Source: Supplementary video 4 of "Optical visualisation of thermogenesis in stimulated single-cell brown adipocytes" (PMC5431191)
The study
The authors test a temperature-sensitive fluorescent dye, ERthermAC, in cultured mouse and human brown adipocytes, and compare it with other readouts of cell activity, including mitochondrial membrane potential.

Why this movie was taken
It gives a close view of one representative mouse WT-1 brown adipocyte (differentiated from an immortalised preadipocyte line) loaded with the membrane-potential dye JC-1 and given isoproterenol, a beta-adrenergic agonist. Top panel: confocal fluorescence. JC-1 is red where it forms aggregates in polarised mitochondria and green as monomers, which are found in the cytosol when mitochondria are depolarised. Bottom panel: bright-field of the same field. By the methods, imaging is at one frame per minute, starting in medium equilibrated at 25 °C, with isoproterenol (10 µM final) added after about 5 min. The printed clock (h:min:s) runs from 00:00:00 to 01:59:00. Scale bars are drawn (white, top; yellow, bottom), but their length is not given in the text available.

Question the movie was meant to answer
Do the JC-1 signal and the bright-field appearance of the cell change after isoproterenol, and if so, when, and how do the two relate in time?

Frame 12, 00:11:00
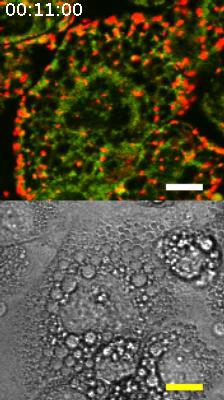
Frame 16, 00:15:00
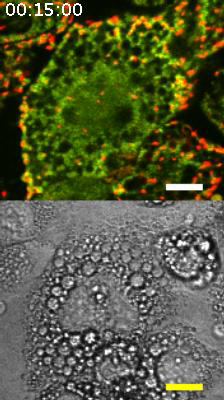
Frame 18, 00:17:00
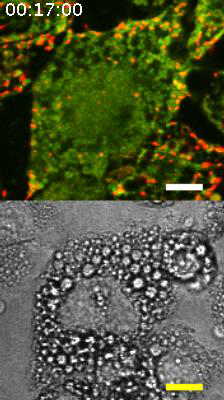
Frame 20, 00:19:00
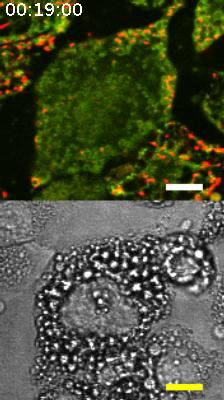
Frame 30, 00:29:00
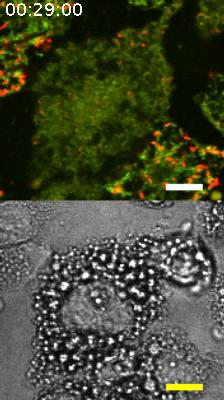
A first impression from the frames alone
Cells collapse one at a time over about 50 minutes, each within a few minutes. Seen: onsets range from about 9-10 min to about 55 min, yet each transition is brief and none reverses. The lower, central and upper-right cells go in spatial order along their contacts, but the lower-right cell, adjoining the central and lower cells, waits longest. Inference: cell-intrinsic thresholds fit better than a simple contact-spread wave, though the first three cells could be coupled. Cumulative phototoxicity remains possible.

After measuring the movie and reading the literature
Fat cells switch on one at a time
After an adrenaline-like drug, 30 of 40 cultured brown fat cells in one field abruptly lost their mitochondrial charge, each at its own time between 11 and 116 minutes and without detectable matching to their nearest neighbours; the paper already reports the staggering.

What sets each cell's delay cannot be tested here: there is no gap-junction block, no flow, no per-cell signalling measure and no vehicle JC-1 movie. What can be tested is whether cells switch separately, and whether neighbours share their timing.

Brown fat cells given isoproterenol do not uncouple together. All six named cells in this movie lose their red, polarised mitochondria one after another: lower 11, central 13, upper-right about 15, left 36, upper-left about 53, lower-right 56 minutes. The movie is a crop of Supplementary video 3. In that field 30 of 40 classified cells collapse between 11 and 116 minutes and 10 of 40 stay polarised. Most clean switches take 2-8 minutes, but some take 11-16 and a few cells drift. No collapsed cell visibly recovered its red aggregates. Red cells persist beside green ones, so bleaching, focus or display scaling is not the main cause. The observation is confirmed, with the 50 minutes a limit of the crop.

The reader preferred cell-intrinsic thresholds over a spreading wave. Nearest neighbours are no more alike than shuffled cells (35 pairs, p = 0.94; p = 0.48-0.97 across distances), also without the four onsets set by eye. The test would usually have found moderate coupling or a noisy wave (71-99% power). The early trio's spatial order is therefore most simply chance, though a few coupled pairs or weak coupling are not excluded. In an independent ERthermAC movie, responder timing is likewise at chance; a hint that responsiveness is patchy depended on the criterion and is dropped. The human movie is weaker support: 3 of 6 regions step clearly, two of them a minute apart, although the paper's Fig. 6B shows wider stagger.

Independent timing is thus supported; a threshold is inferred. FCCP acts on all cells at once in the paper, placing the variable delay upstream of depolarisation, and lipolysis inhibition prevents depolarisation in another study. Light damage is unlikely as the main cause, since vehicle ERthermAC cells stay flat and a quarter of JC-1 cells survive, but it is not excluded for late collapses.

The paper has the finding: Fig. 4B plots 47 staggered traces, S10 plots this central cell, and the text calls the activation staggered and its timing random. Only the neighbour test is added. Real, ordinary for this preparation, already reported.

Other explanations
1) Contact-spread or diffusible wave: the first three cells (11, 13, 15 min) are in spatial order, but only 5 of 35 neighbour pairs fall within 3 min, against 4.5 expected by shuffling, and neighbour tests are at chance in both mouse fields. In Video 1 responders p=0.28-0.49 (20% criterion) and 0.72-0.86 (30%). About 7% as main driver; a few coupled pairs remain possible. 2) Patchy responsiveness: with non-responders included, Video 1 gives p=0.007-0.045 but 0.018, 0.167, 0.082 as the step criterion changes, and JC-1 gives 0.14-0.53: not robust. 3) Cumulative phototoxicity: vehicle ERthermAC traces are flat (n=31 cells) and 10 of 40 JC-1 cells stay polarised for 2 h under the same light; but I found no vehicle JC-1 trace, so JC-1-specific light damage is untested. About 8% as main cause. 4) Uneven drug arrival: about 3%; cannot easily separate adjacent cells by 43 min (central 13, lower-right 56). 5) Bleaching/focus: excluded as main cause, cell-bounded and unsynchronised.

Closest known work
PMC5431191 (source, opened): nearest; same field, same staggering, plotted and discussed; lacks a neighbour test. PMC3983686 (passages opened): norepinephrine plus palmitate depolarises primary brown adipocytes as a wave within each cell, within minutes; heterogeneous at suboptimal dose; lipolysis inhibition prevents depolarisation. Differs in dye and agonist; no between-cell onset map in passages read. PMC5518710 (passages opened): isoproterenol, TMRM loss and ERthermAC drop as waves crossing individual cells; no between-cell timing in passages read. PMC13204437 (abstract only): connexin-43 coupling in perivascular adipocyte Ca2+ responses; different tissue and readout. What is left as new: only the neighbour-independence test.

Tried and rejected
Contact-spread wave (permutation tests, distance from first cell, simulated waves and coupling). Patchy responsiveness, claimed from a check, withdrawn as not robust to criterion. Sigmoid midpoints in Video 1 misplaced gradual cells and its end-level rule missed two clear steps, so steepest-drop times replaced them. Fits in the small crop mostly unusable. Global bleaching or focus. Searches on phototoxicity and adipocyte gap junctions gave no direct test.

